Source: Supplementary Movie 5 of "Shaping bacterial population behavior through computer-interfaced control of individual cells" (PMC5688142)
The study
The authors grow single Escherichia coli cells at the closed ends of narrow microfluidic channels ("mother machine"), measure each cell's fluorescence every 6 min, and let a computer send red or green light back to each cell.

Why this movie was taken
It tests a part-biological, part-digital feedback circuit in single cells. Cerulean CFP is made from a light-regulated promoter (CcaSR system): green light activates it, red light deactivates it. For each cell the computer keeps a virtual inhibitory signal, produced in proportion to measured CFP and removed in proportion to its own level; above a threshold the cell gets red light, otherwise green. No signal is exchanged between cells. Upper panels (grey): CFP images of the measurement regions of cells 1 to 4, each about 2.6 × 5.2 µm; daughter cells may also be in view. Lower panel: CFP fluorescence (a.u.) against time, in the colours of the cell labels. Printed clock 0 to 2400 min; no scale bar.

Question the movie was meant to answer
How does CFP fluorescence behave over time in each cell under this circuit, and how do the four cells compare?

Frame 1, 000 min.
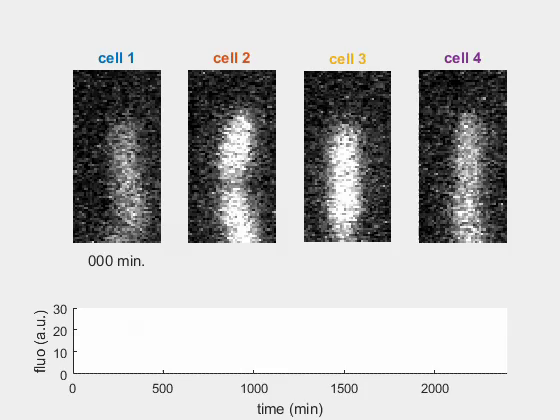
Each E. coli mother cell carries the CcaSR light switch. From other work, green light makes the membrane kinase CcaS phosphorylate CcaR, which turns on the promoter driving Cerulean CFP, and red light reverses this. Red light stops new synthesis but does not destroy CFP already made; if the protein is stable, as CFPs usually are, its concentration falls mainly by dilution as the cell grows and divides. The computer supplies the missing half of the loop, a virtual inhibitor that builds up with CFP and triggers red light above a threshold. This is delayed negative feedback: transcription, CFP maturation, dilution and inhibitor accumulation all add lag, so CFP could either settle at a steady level or overshoot and oscillate. The movie tests which occurs and, since the cells exchange no signal, whether they keep common timing.

At time zero the cells already differ: cells 2 and 3 hold much more CFP than cells 1 and 4, probably reflecting differences in earlier expression or light exposure. CFP fills the cytoplasm of each rod. In cell 2's channel a dim, narrowed gap separates two similarly bright bodies, consistent with a mother and daughter at or just after division, which share CFP without changing its concentration. No trace is plotted yet, so no dynamics can be inferred.

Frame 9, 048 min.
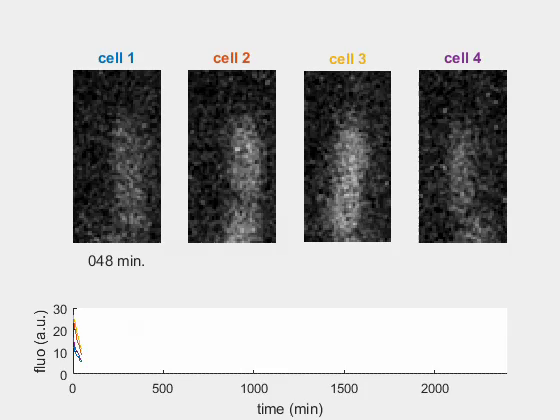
All four cells have nearly stopped making CFP and are probably growing out of their old stock. CFP falls from about 25 to 9–11 a.u. in cells 2 and 3, and from about 13 to 6 in cells 1 and 4. High and low cells thus lose a similar fraction, roughly halving every 35–45 min, as expected for first-order loss.

The growth cycle fits dilution: cell 2, pinched at the start, separates from its daughter, elongates, and shows a new mid-body constriction by 42–48 min, while cell 3 divides around 18–24 min and elongates again. CFP declines smoothly through these divisions, because growth in volume dilutes it, not the split itself. Some photobleaching or proteolysis could add to the loss.

The promoters are therefore probably off, most likely under red light, though the light state is not shown. The shared decline probably reflects a common starting condition, and no feedback-driven recovery has appeared yet.

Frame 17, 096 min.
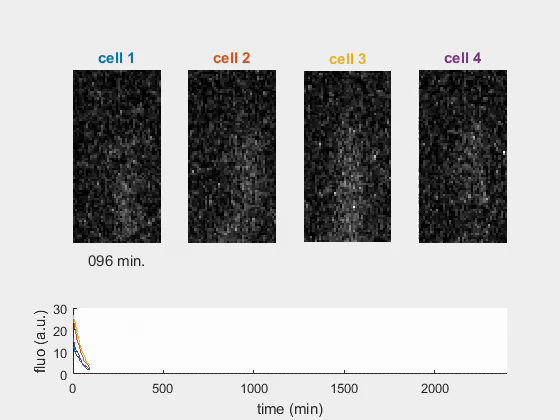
All four cells are still diluting out old CFP with little or no replacement, and their promoters have probably been almost silent throughout. Cells 2 and 3 fall from about 9–11 to 3–4 a.u., and cells 1 and 4 from about 6 to 2. Halving takes roughly 30–35 min, close to the earlier rate, so loss remains near first-order with no sign of renewed synthesis. Because each cell loses a similar fraction, the initial gap of over 10 a.u. shrinks to 1–2 without any communication, and cell 3 remains the brightest. The rods now barely exceed camera noise, so divisions can no longer be followed reliably.

The continued fall at such low CFP fits the loop's built-in lag. The virtual inhibitor probably outlasts the CFP that produced it and keeps red light on. Alternatively, green light may already have returned, with transcription and CFP maturation yet to catch up. The traces cannot separate these, and feedback has not yet shown itself.

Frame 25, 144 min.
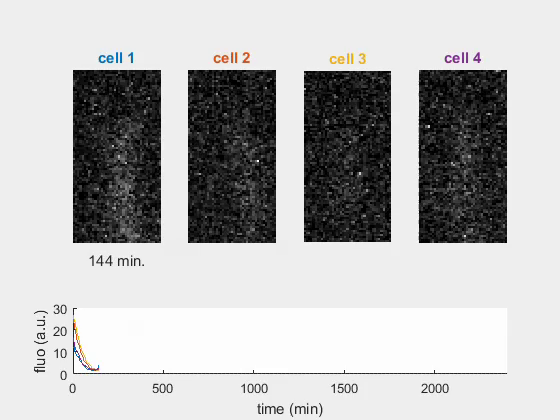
Cell 1 has begun making CFP again, the first sign that the loop can release its own repression. Its trace levels off near 2 a.u. by about 120 min, then climbs to roughly 3.5–4 by 144 min, and its rod re-emerges from the camera noise at 138–144 min. Because growth keeps diluting CFP, a rise requires new synthesis. Cell 1's virtual inhibitor has therefore probably fallen below threshold, and green light must have returned some time earlier to allow for CcaR activation, transcription and CFP maturation.

Cells 2 and 3 continue down to about 1.5–2 a.u., where the slope flattens, probably at leaky expression plus background. Cell 3, the brightest at 96 min, is now barely detectable, while cell 4 shows a faint rod that may be an early recovery. This order fits the starting levels: cells 1 and 4 held less CFP, so probably accumulated less inhibitor and escape sooner. One upturn does not yet show oscillation.

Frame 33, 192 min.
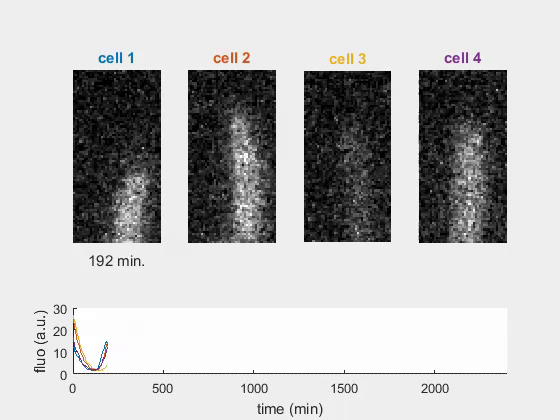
All four cells have now switched CFP synthesis back on, so the loop has released repression in each of them, but at different times. Cell 1 leads, climbing from about 4 to 15 a.u. and flattening between 186 and 192 min. Cells 2 and 4 follow roughly 10–15 min behind and reach about 13–14, while cell 3 has only just reached about 4, some 45 min after cell 1. Cell 2 shows an offset between two bodies around 168–174 min, probably a division, yet its CFP keeps rising.

Such steep rises against dilution imply strong promoter activity, probably under green light. Cell 1's flattening may mean that its virtual inhibitor has crossed threshold and red light has returned, or simply that dilution is catching up with synthesis.

Cell 2 started almost as high as cell 3 but recovers with cell 4, so my earlier link between starting level and escape order is too simple; cell-to-cell differences in promoter response or dilution probably contribute.

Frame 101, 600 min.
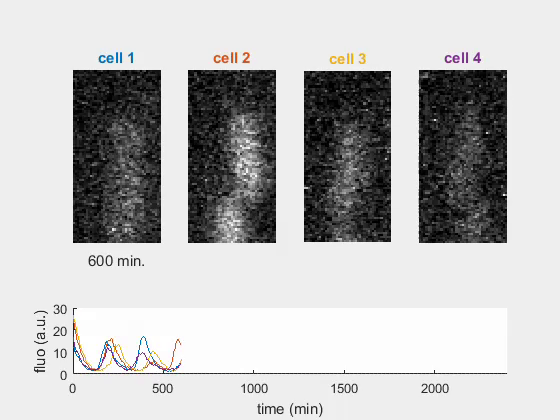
The loop now clearly oscillates in each cell: CFP is made in pulses, diluted away, then made again. Cell 1's flattening at 192 min was a true peak (about 15 a.u.), followed by decline, a second peak near 390 min (about 17) and a third rise now. Cell 4 follows similar timing, but its second pulse reaches only about 10. Cell 3 peaks later, near 255 and 450 min, so peaks in these three cells recur roughly every 190–200 min. That greatly exceeds the earlier CFP halving time, as expected if virtual-inhibitor build-up and decay add delay.

Cell 2 is less regular. After its first peak near 215 min it makes a weak pulse of about 5–6 a.u. near 450 min, then a full one near 580 min (about 16). The weak pulse probably added little inhibitor, allowing early release. Its rod separates into two bright bodies between 576 and 600 min, probably a division. All four cells are dim together near 528 min, but cell 2 recovers first, so that alignment did not lock their phases.

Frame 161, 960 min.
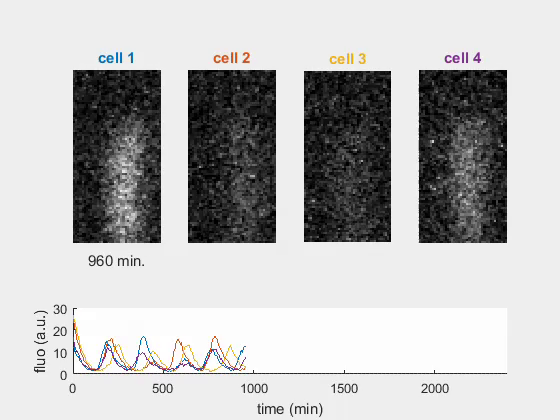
The loop keeps cycling without damping, but each cell runs on its own clock. Cells 1, 2 and 4 drift into near alignment, peaking around 770–790 min at about 11, 17 and 11 a.u. while cell 3 is almost dark. Cell 3 then pulses alone near 875 min (about 13) as the others dilute out their CFP. By 960 min cell 1 is high again (about 12–13), cell 4 is still rising near 7–8, and cells 2 and 3 are low. The shared peak therefore looks like coincidence of independent oscillators, not coupling.

Timing also varies within cells. Cells 1 and 4 make weak pulses near 620–630 min (about 7 and 5) and peak again only some 150 min later, as cell 2 did after its weak pulse. This supports less CFP leaving less inhibitor and an earlier return of green light. Cell 3's latest interval stretches to about 235 min. Around 792 min, cells 2 and 4 show separating bodies with both halves bright, so division does not end the pulse.

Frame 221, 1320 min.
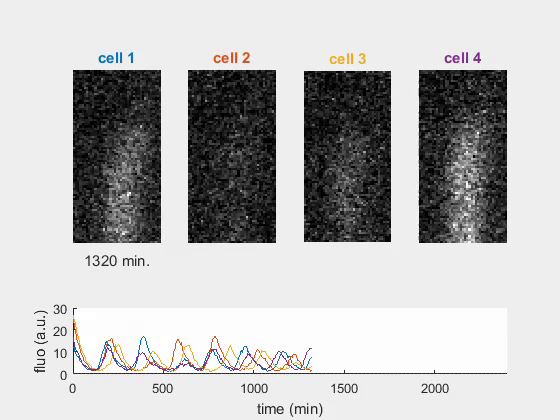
All four cells keep pulsing CFP on independent clocks, and their order has changed. At 960 min cell 1 was ahead of cell 4, but cell 4 completes its next cycle in about 165 min (peak near 1140) against about 215 min for cell 1 (near 1170). Now cell 4 is at or near another peak, about 11–12 a.u., while cell 1 is still climbing through 7–8. Cells 2 and 3 peaked out of step with that pair near 1020 and 1055 min, then together near 1220–1230, cell 2 at about 9 and cell 3 at only about 5. Cell 2 has now diluted back to baseline, while cell 3 shows only faint CFP.

Peaks of about 5–12 a.u. are smaller than many earlier ones, most clearly in cells 2 and 3, whereas cell 4 is not shrinking. CFP still mostly halves in about 25–35 min after each peak, as it did before, so generally faster dilution is not an obvious cause; noisy expression or earlier repression could make pulses smaller, and the traces cannot tell these apart. Rhythm persists in each cell, but timing still wanders, probably through variable synthesis and growth.

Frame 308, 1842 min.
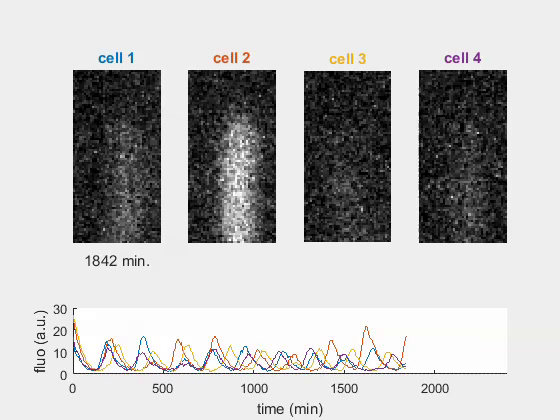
Negative feedback still drives repeated CFP pulses in all four cells, so the loop is not settling to a steady level. Cell 2 shows this best: it pulses to about 15 a.u. near 1430 min and 22 near 1620, its largest pulse since the start, and has already reached about 17 on a new rise. Cell 3 holds near 10–11 through three further pulses. The smaller peaks before were therefore probably fluctuations in synthesis rather than damping.

Cell 3's rod shows no dividing gap through these pulses, whereas gaps passed repeatedly through its earlier ones of similar brightness. CFP still halves in about 25–30 min, so the cell keeps growing and probably divides farther from the closed end, as a longer cell.

Cell 2 stays low until about 1800 min, then CFP climbs steeply, roughly tripling between 1818 and 1842, which implies strong promoter activity outpacing growth. Its interval after the 22 a.u. pulse is already over 220 min, against about 190 before it, consistent with more inhibitor to clear. Cell 4 complicates that rule: a modest pulse near 1495 min (about 9) is followed by a gap of some 270 min, so slow promoter response or growth probably matters too. Cell 1 is only starting to recover, while cells 3 and 4 have diluted most of their CFP, so phases remain independent.

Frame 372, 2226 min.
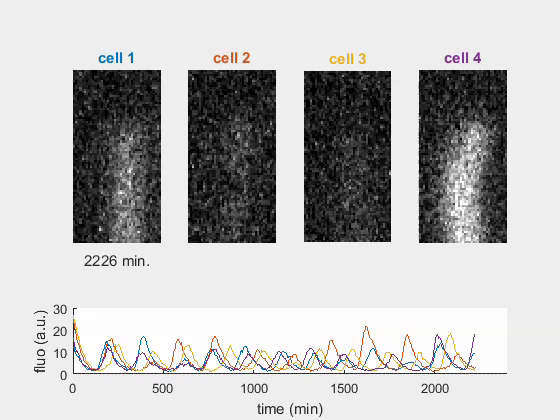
The circuit is still driving full CFP pulses. Cell 3 makes its largest pulse since the start (about 18 a.u. near 2085 min), cell 4 reaches about 17–18 near 2020 and cell 1 about 14, whereas cell 2 falls from 18 near 1850 to about 9 near 2130, so the strengthening is not shared by all cells. Cell 4 then dilutes to baseline by 2178 and climbs back to about 18 by 2226, so its promoter must be making CFP much faster than growth dilutes it.

The bright rods of cells 2, 3 and 4 stay unbroken to the edge of the view at their peaks, although dividing gaps passed through earlier pulses that were dimmer. CFP still halves in about 30–40 min after those of cells 3 and 4, and after cell 2's 1850 pulse, so growth continues and the cells have probably become longer, dividing out of view. Cell 3 also slides about 1 µm away from the closed end near 1930 and is back by about 2050, without losing its rhythm.

Pulse size only partly predicts timing. Cell 1's weak pulse (about 5–6) is followed by a peak some 170 min later, and cell 2 waits about 280 min after its 18 a.u. pulse. However, cell 4 returns sooner after its large pulse (just over 200 min) than after its 9 a.u. one near 1770 (about 240), so variable promoter response or growth probably contributes. Cells 1 and 4 now rise together while cells 2 and 3 are low, another alignment that needs no communication.

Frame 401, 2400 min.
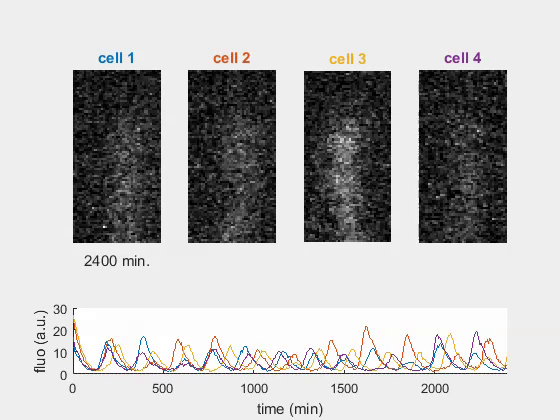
The loop keeps pulsing to the end without settling. Cell 4 peaks near 19–20 a.u. around 2235 min, its largest pulse, and cell 1 near 9 at about the same time; both then dilute smoothly to 2–3, so their promoters have probably been nearly silent, although cell 1 may be starting to recover at the end. Cell 3 makes a weak pulse of about 8 near 2300 min, dilutes to about 3, and is climbing steeply again by 2400. This again fits little CFP leaving little inhibitor and an early return of green light.

Cell 2's mother has probably stopped growing and responding. The rod at the closed end stays equally dim from about 2190 to 2400 min, neither making CFP nor diluting it, while other falling pulses halve every 25–40 min. The pulse of about 16 a.u. near 2300 comes from the next cell along the channel: it brightens steeply from about 2256, peaks near 2290–2310 and halves in about 30–40 min, so that cell is growing and switching normally. The border between the two bodies stays in place for about 100 min, as expected if the mother no longer elongates. The plotted value therefore follows the neighbour, and this last pulse should not be counted as the mother's. Growth arrest or death would explain it; no growth marker is shown, so which one is a guess.

Overall, the circuit gives each cell sustained pulses, roughly 140–280 min apart and variable in size, without lasting synchrony.

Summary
Each E. coli cell makes CFP from the CcaSR promoter, while the computer accumulates a virtual inhibitor in proportion to CFP and answers with red light above a threshold. Red light stops synthesis but does not remove CFP, which is probably lost mainly by dilution: after peaks it halves in about 25–40 min, close to the spacing of visible divisions (roughly 35–45 min in cell 2).

All four cells began with old CFP (about 13–25 a.u.) and diluted it to about 2 by 110–150 min, cells 1 and 4 first. Cell 1 was clearly making CFP again by 144 min and the others by 192 min. Pulses then continued in every channel until 2400 min, about 11–12 times, with most peaks between 5 and 20 a.u. and one of 22 (cell 2, near 1620). CFP rose and fell smoothly through visible divisions. Pulses were smaller around 1000–1320 min, but later large pulses in cells 2, 3 and 4 argue against damping. From about 2190 min cell 2's mother no longer takes part, and its trace follows a neighbour. The inhibitor and light state were never shown, so their part in each turn is inferred.

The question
CFP oscillates in every cell, in sustained but irregular pulses. Peaks recur on average every 185–210 min in all four cells; single intervals run from about 140 to 280 min. Cell 2 makes the single largest pulse, and cell 4 its largest only after 2000 min. Phases drift: the cells are low together near 125 min, cells 1, 2 and 4 peak together near 780, and cell 3 pulses alone near 875.

The movie answers clearly that the cells oscillate and lack lasting synchrony, best seen in the 600, 1842 and 2400 min traces. After 200 min the cells' brightness is uncorrelated on average (mean pairwise correlation about 0), whereas in the study's positively coupled ring (Supplementary Movie 6) the four cells rise and fall together (about 0.6). It only partly explains the variability, because there are four cells and no inhibitor or light traces.

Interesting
1. A mother can drop out while her trace goes on oscillating. Cell 2's rod at the closed end keeps the same dim CFP from about 2190 to 2400 min, without dilution, while the adjacent cell makes a full pulse near 2300 that is plotted as cell 2. I am confident that the two bodies differ and that the closed-end one is not diluting CFP; growth arrest or death is the likely reason. The constitutive YFP images and length of each body would test this.

2. Dividing gaps disappear from view while growth goes on. Gaps pass through most bright pulses early on, but are rarely or not seen in cell 4 after about 1100 min, cell 3 from about 1340 until its last weak pulse, and cell 2 after about 1770, even in brighter pulses, while CFP still halves in about 22–40 min. The cells have probably become longer, perhaps from long exposure to light or expression load. I am moderately sure; the view is too short to measure cell length, so images of the whole channel would be needed.

3. Weak pulses are often followed by early ones (cell 2, 450 to 580 min), but cell 4 waited about 275 min after a 9 a.u. pulse, and its pulses strengthened to 17–20 a.u. only after 2000 min. Inhibitor memory may combine with noisy promoter response or slow changes in cell size and CcaSR levels. I am moderately sure of the first and unsure of the second; the logged inhibitor and light, a constitutive reporter and many more cells should show which stage was late or changed.

